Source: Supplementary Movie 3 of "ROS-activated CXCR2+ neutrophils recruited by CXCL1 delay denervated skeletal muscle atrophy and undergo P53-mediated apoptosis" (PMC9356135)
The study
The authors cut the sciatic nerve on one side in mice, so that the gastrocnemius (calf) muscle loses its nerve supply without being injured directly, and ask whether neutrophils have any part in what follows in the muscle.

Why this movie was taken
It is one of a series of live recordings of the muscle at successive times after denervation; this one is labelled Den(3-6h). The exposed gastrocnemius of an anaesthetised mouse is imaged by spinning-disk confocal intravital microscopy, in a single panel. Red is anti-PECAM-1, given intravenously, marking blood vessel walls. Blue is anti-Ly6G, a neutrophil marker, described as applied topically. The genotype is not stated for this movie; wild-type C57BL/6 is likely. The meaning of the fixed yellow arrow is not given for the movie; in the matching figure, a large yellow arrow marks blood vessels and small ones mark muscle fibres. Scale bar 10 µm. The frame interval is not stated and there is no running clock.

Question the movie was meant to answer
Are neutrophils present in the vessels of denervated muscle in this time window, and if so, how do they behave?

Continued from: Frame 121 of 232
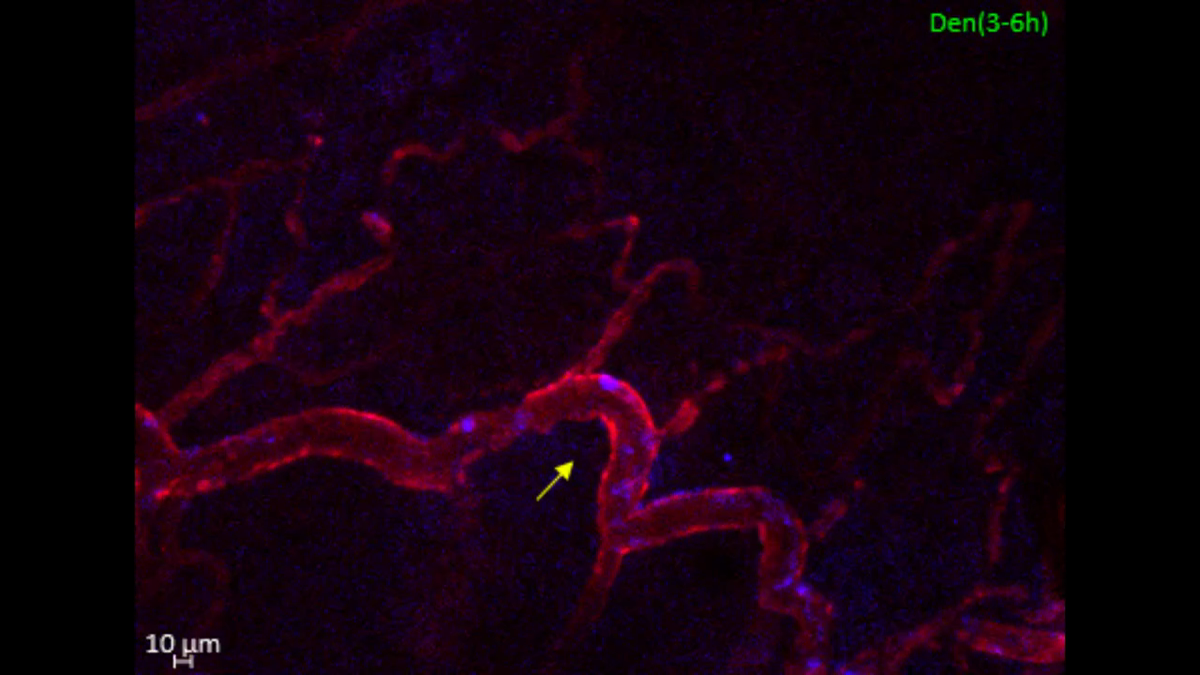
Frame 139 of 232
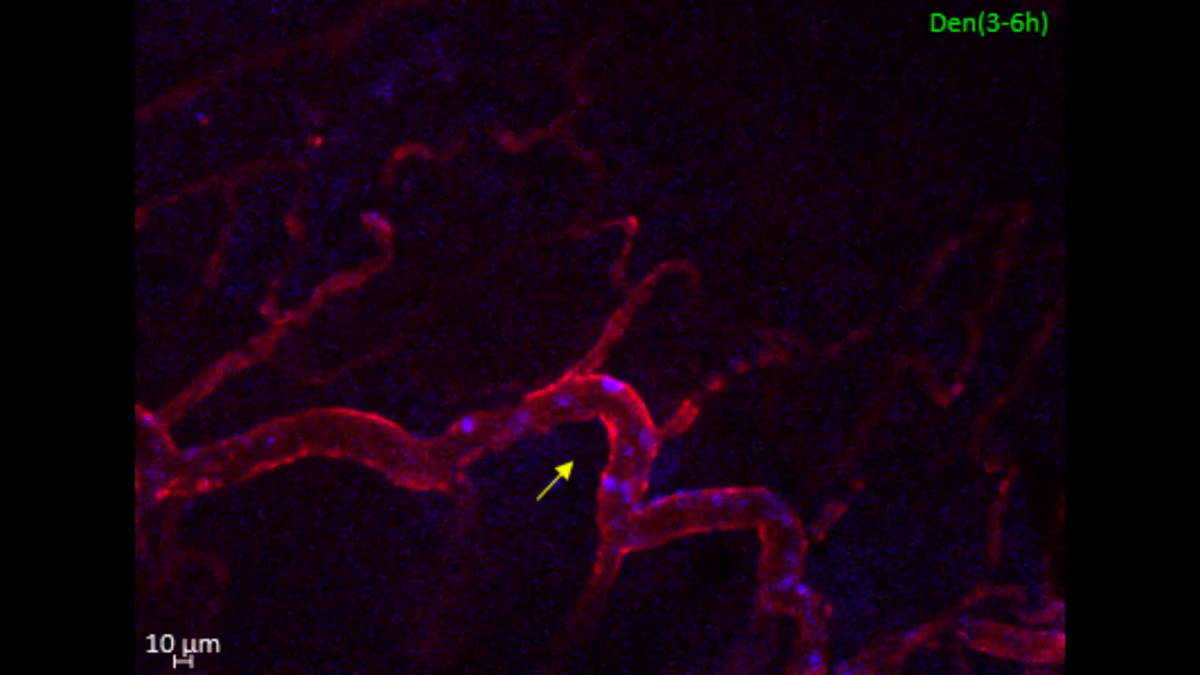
Neutrophils are arriving in a fresh wave, rolling from the fork toward the curve, and one is slowing sharply as it goes. A bright Ly6G-positive cell appears at the bend upstream of the fork, then signal shows on the wall of the connecting segment, then at the fork's lower wall, then just above it. These may be several cells in succession, but the order again supports flow toward the wide segment. The leading cell moves about 14 µm up the inner wall, then only about 2 µm more, and is still there now. That deceleration could be selectin-type rolling passing into integrin-type arrest; it needs to hold longer to count.

Farther on, a visitor pauses beside the cell near the branch point and leaves, while another now lies between the arrested neighbour and the crest cell. Both established cells hold.

The spot outside the vessels vanished quickly, so it offers no support for a neutrophil that had entered the tissue. No exit is visible.

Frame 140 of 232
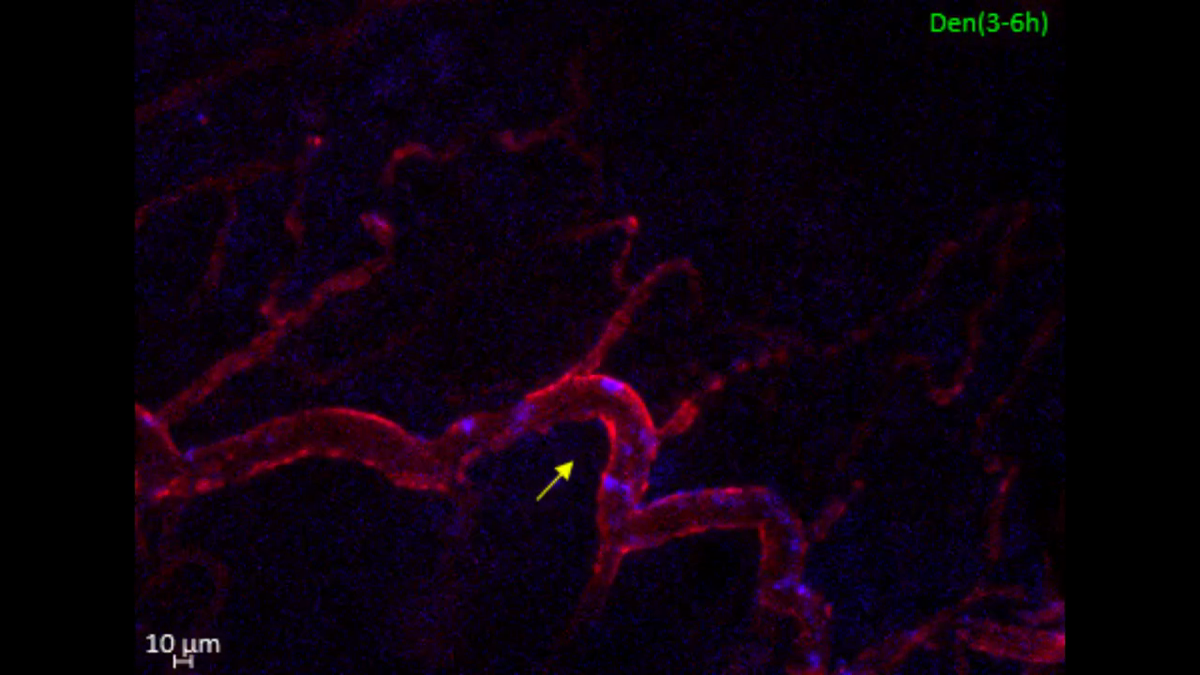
A visiting neutrophil has probably rolled about 20 µm along the curve and stopped, at least briefly, beside an already arrested cell. The Ly6G-positive spot between the crest cell and the arrested neighbour is gone, and the neighbour's signal is now brighter and elongated. That matches the direction of travel inferred earlier and the short-lived pairing seen there before. A single step cannot prove it is the same cell, and the last visitor to this site was not retained.

The neutrophil that had slowed above the fork keeps its place for another step, its signal now blending with the cell next to it. This is compatible with arrest but too brief to establish it. The crest cell and the one near the branch point hold.

A small Ly6G-positive spot in the corner where a side branch joins the wide segment has been there faintly before; it looks clearer partly because this frame has a darker background, so I would not call it a new arrival. No neutrophil has visibly left the vessel.

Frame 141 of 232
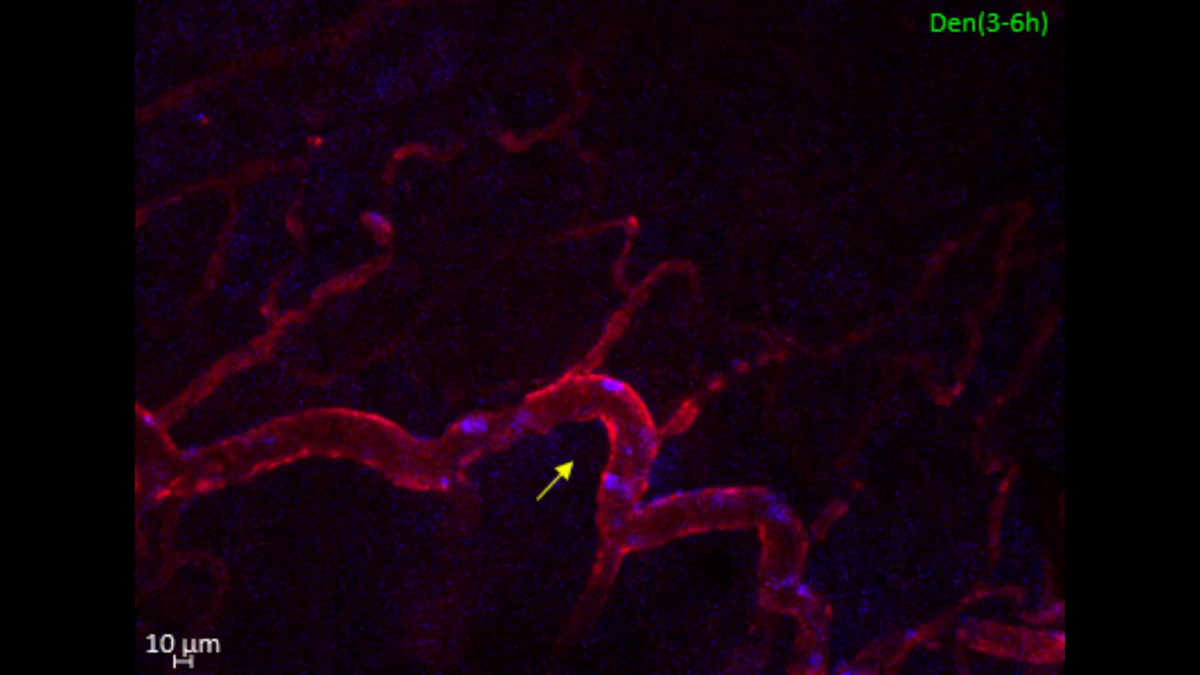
The rolling neutrophil has probably moved on again, about 25 to 30 µm in this step, and is now touching the arrested cell near the branch point. The Ly6G signal beside the arrested neighbour shrinks and pales, while the branch-point signal lengthens from about one cell's width to nearly two. This step resembles the previous one in length and direction, so the apparent stop I described last time was more likely a single sighting of a cell that kept rolling. The branch-point cell spreading, or a fresh cell landing from the blood, would look similar.

A small Ly6G-positive spot also appears on the lower wall just beyond the branch point, where earlier visitors touched down and were lost, again supporting a recurrent contact site.

The neutrophil above the fork holds for another step, modestly strengthening the case for arrest. The crest cell stays too. The spot at the side-branch corner is fainter but still there, so it is probably a weakly labelled cell that remains in place rather than one that let go. No neutrophil has visibly left the vessel.

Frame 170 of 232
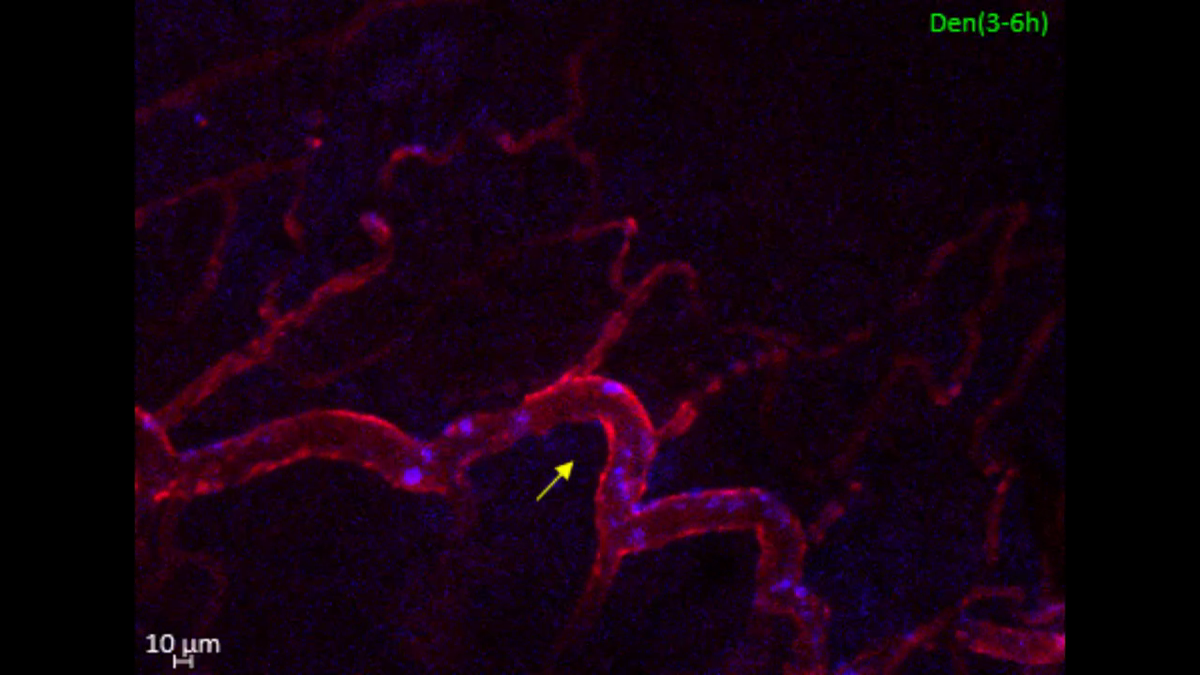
The neutrophil I was watching above the fork has arrested, and it is now crawling. It stays attached to the inner wall for the whole interval and creeps some 8 µm up the limb, in the direction of flow, about a hundred times slower per frame than the cells rolling past it. As it moves clear of the resident patch, the single bright signal resolves into several Ly6G-positive spots along the limb. Deceleration, arrest and slow crawling in one cell fit selectin-type rolling passing into integrin-dependent adhesion, although neither molecule is labelled.

A second site is filling. In the angle of the fork, Ly6G signal that was faint becomes a compact bright cell, and slow tracks along the adjoining wall suggest that adherent cells crept into it. The crest cell, branch-point cell and arrested neighbour still hold.

Other cells keep streaming through. The visitor at the branch point rolls away in one step, a bright cell or cluster visits the fork's lower wall briefly, and a large cell with a smaller companion now lies just beyond the branch point, at the recurrent contact site. Ly6G signal now also shows in a capillary, so neutrophils probably travel there too. No exit is visible.

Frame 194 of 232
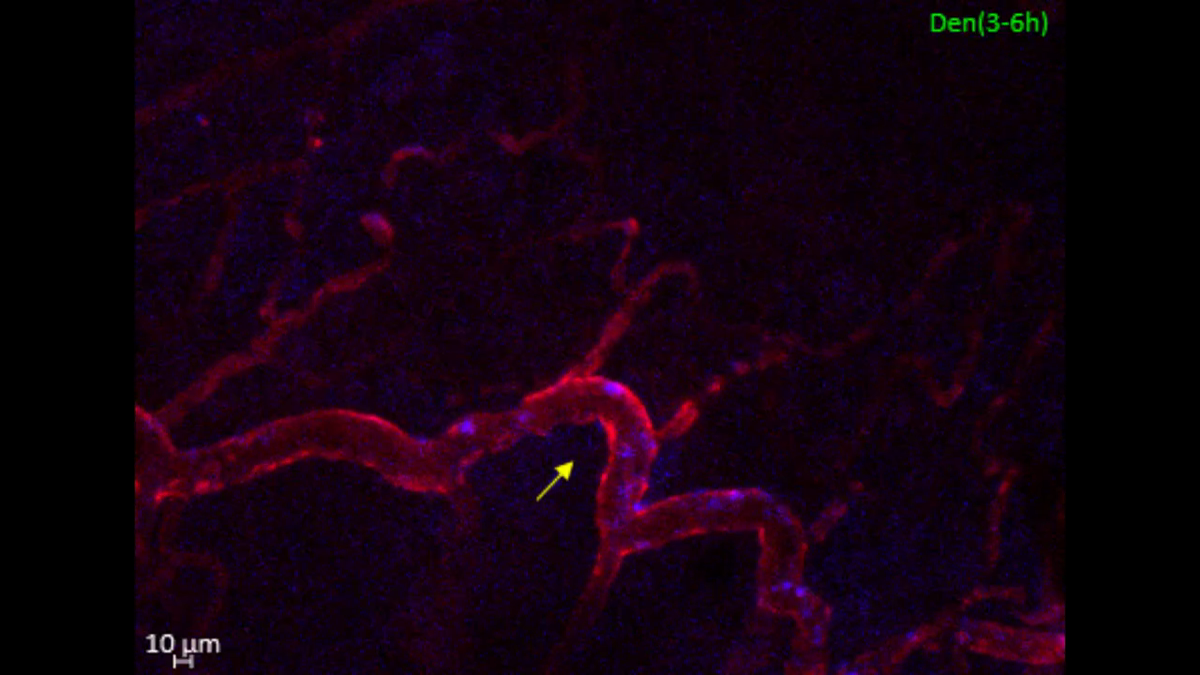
One crawling neutrophil lets go and another is caught, so the population held on this wall is turning over. The cell that arrested above the fork and crept up the limb stays attached for about 48 frames in all, then detaches in a single step. A cell next moves up the limb, round the curve, past the neighbour and branch-point cell and into the wide segment at about 20 to 40 µm per frame, the pace of the other rollers. Its firm adhesion was therefore reversible, and it ended in release back into the flow rather than visible exit.

A few frames later a roller comes through the bend beyond the fork, its steps shrinking from about 15 µm to a few µm, and stops on the upper wall of the connecting segment, where it is still held. The cell in the fork's angle also stays bright.

The large cell and its companion just beyond the branch point are soon gone. On the curve, one cell passes between the crest cell and the arrested neighbour, and another shows once at the mouth of the side branch; they are probably separate cells, the second perhaps delivered by that branch, as in a converging venule. The crest and branch-point cells hold, and the neighbour keeps its place but ends dimmer. No neutrophil visibly exits.

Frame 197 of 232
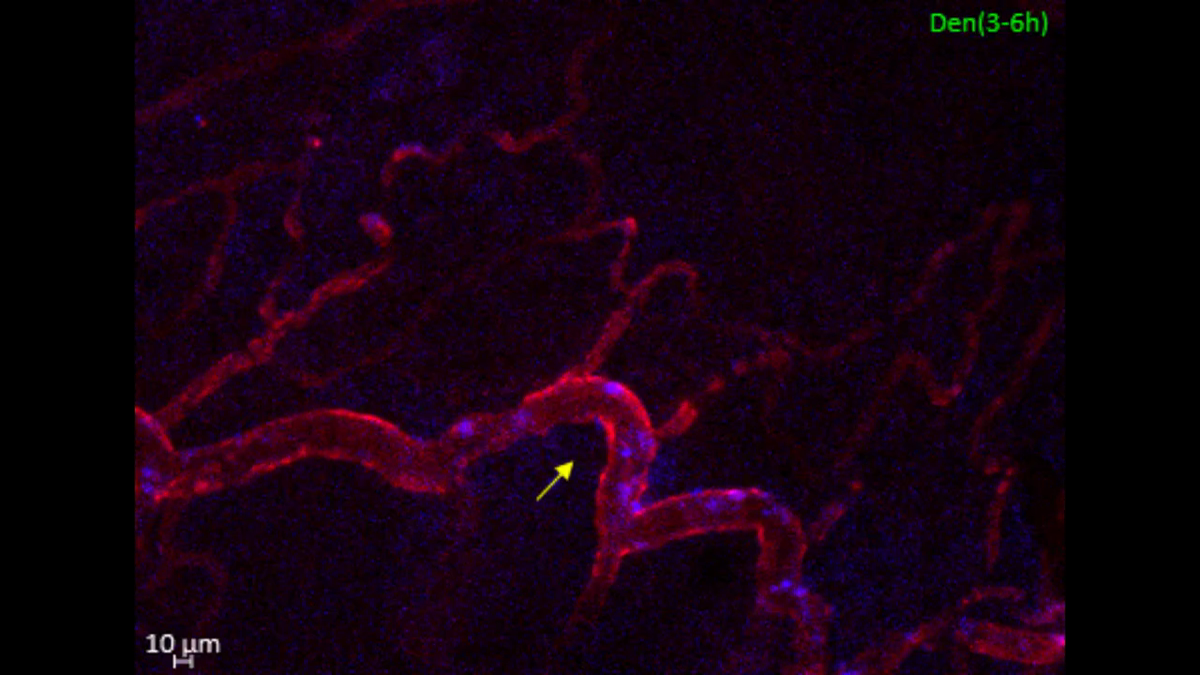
The neutrophils held on this vessel wall change little over these few frames, so they remain firmly adherent. The crest cell, the branch-point cell, the pair in the limb, the cell in the fork's angle and the one newly stopped on the connecting segment all keep their places.

Ly6G signal above the fork brightens in the last step, but no cell can be followed toward it, and signal at the fork's lower wall does not fade. The neighbouring resident cells and the capillary outlines recover at the same time, so the frame before was probably just dimmer or slightly out of focus. I would not count this as a new arrival. The arrested neighbour's dimming just before is open to the same reading.

Ly6G-positive spots show at the far end of the wide segment, probably passing or briefly tethered cells, so traffic continues at a low level. The grainy haze outside the limb has no cell shape, so I would not read it as exit.

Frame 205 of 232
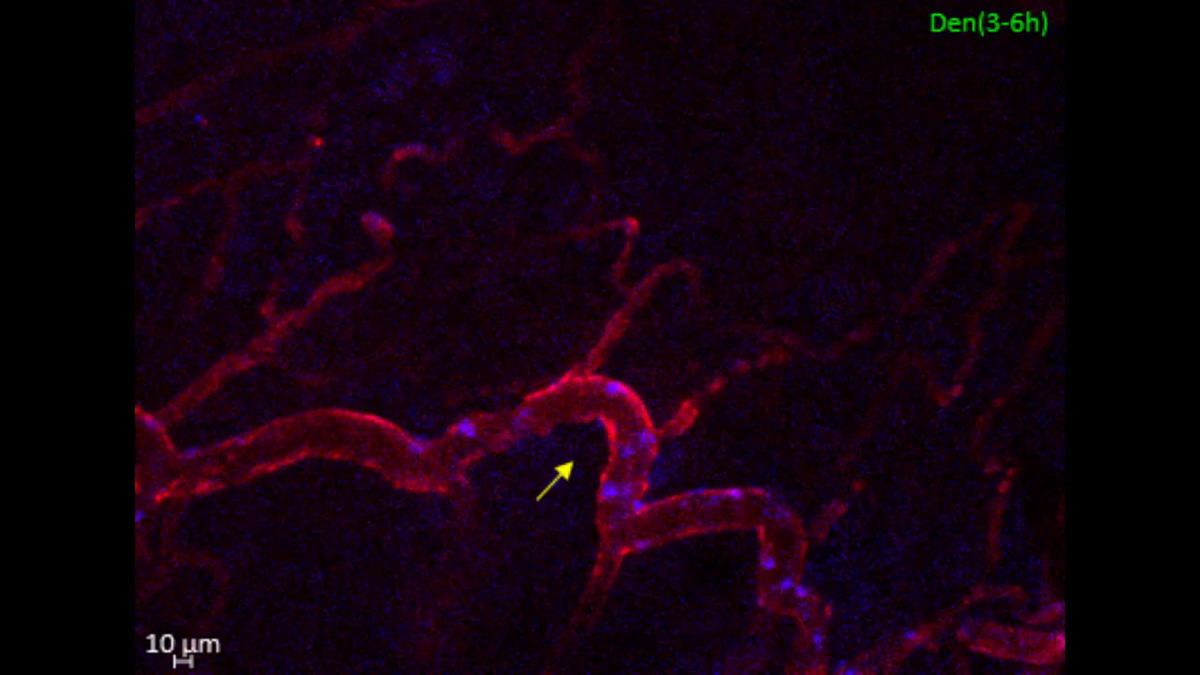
A single neutrophil can now be followed, with fair confidence, as it comes along the vessel and slows. An unusually bright Ly6G-positive cell appears at the bend upstream of the fork, then on that bend's inner wall, in the middle of the connecting segment, on the wall just above the fork, and finally a little farther toward the curve. Its steps shrink from roughly 40 µm to about 15 µm per frame. This ordered path is the best support yet for flow from fork to curve, and so for a venule. The deceleration fits selectin-type rolling at the repeatedly used slowing site, but arrest would need it to stay.

A fresh cell now occupies the upstream bend, so supply continues. Another appears near the wall just beyond the branch point, while the spots at the wide segment's far end have gone. On the curve, a cell at the side-branch mouth has held for several frames, perhaps a new adherent cell. The crest and branch-point cells remain, and none visibly exits.

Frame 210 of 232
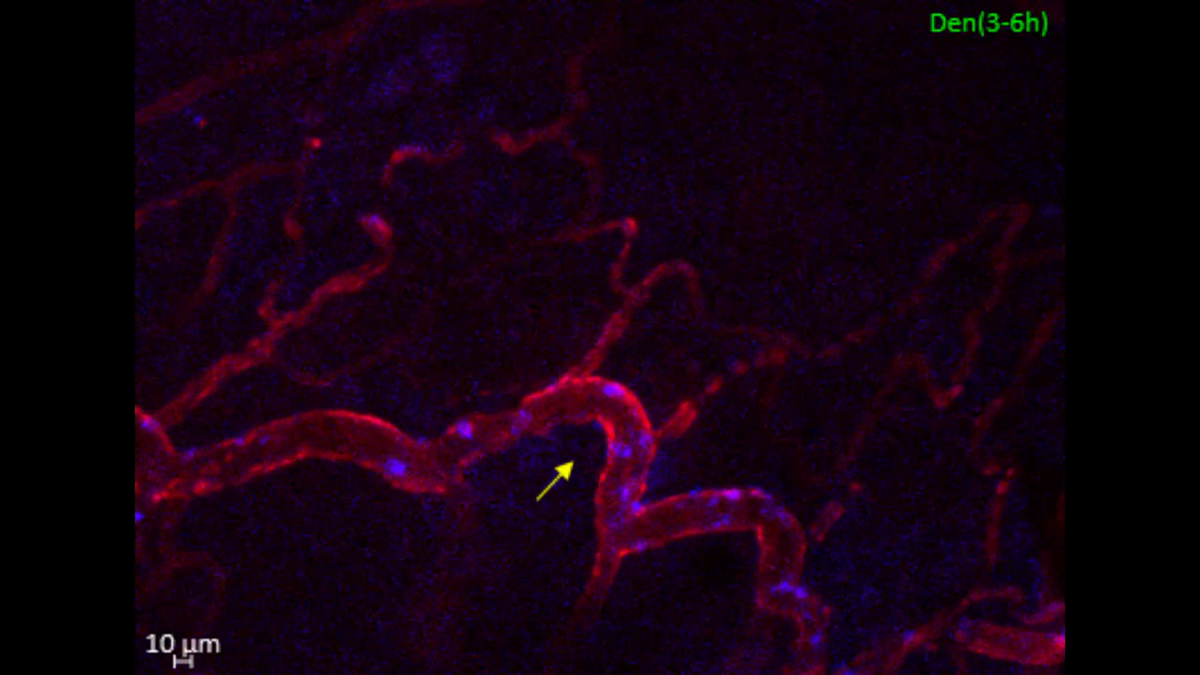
The neutrophil that had slowed above the fork is not arrested: it rolls on about 25 µm up the limb in the next step, and at least two more follow along the same route. Bright Ly6G signal then appears beyond the curve near the arrested neighbour, beside the branch-point cell, and in the wide segment, each about 25 to 35 µm on. The jump around the curve is about 60 µm in one frame, twice the others, so this may be a second cell. Behind it, the cell from the upstream bend covers about 45 µm per step to the fork, slows to about 15 µm per step there, and then speeds up into the limb, while another follows from the bend into the connecting segment.

Two cells in a row slow at the same place and then leave it. That fits a local drop in wall shear where the branch joins, or a patch of stickier endothelium; the movie cannot separate these. The repeated order makes fork-to-wide-segment flow, and therefore a venule, more secure, and fits selectin-type rolling with integrin-type arrest limited to fewer cells. The crest and branch-point cells hold, and so does the side-branch-mouth cell, strengthening the case for its adhesion. None visibly exits.

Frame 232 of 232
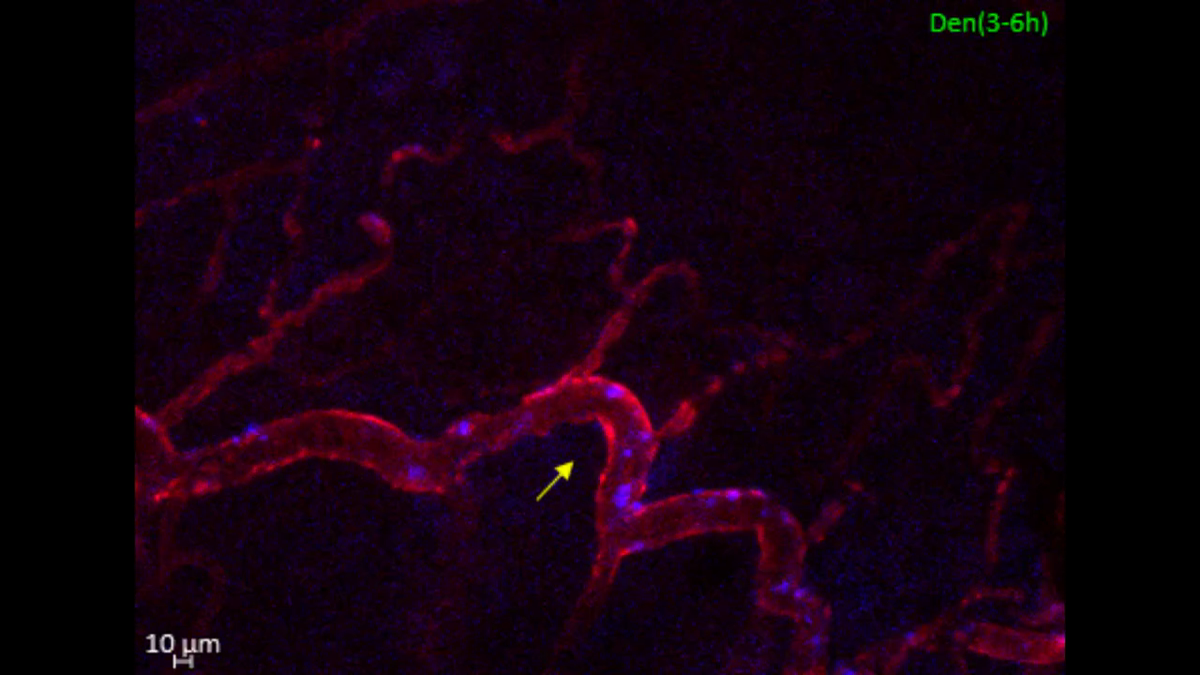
Neutrophils are still rolling through this vessel in succession at the end of the recording, past a larger set of cells that stay put. Visitors twice swell the Ly6G signal beside the crest cell and leave without displacing it; the second can be followed past the neighbour and the branch-point cell into the wide segment, at roughly 20 to 45 µm per frame. Meanwhile a large, bright cell or cluster moves along the connecting segment to the fork's lower wall, then just above it. Both sequences follow the venular flow inferred before.

The crest, branch-point and side-branch-mouth cells hold, as do the cell in the fork's angle, the pair in the limb and the one that stopped on the connecting segment, consistent with integrin-type adhesion. The arrested neighbour is now faint, so it may have loosened or lost a partner.

For this 3–6 h window, neutrophils are present, rolling, arresting and in a few cases crawling or letting go, without visible exit. That fits activated endothelium, but with no innervated or sham comparison here, the movie cannot attribute it to denervation rather than surgical exposure.

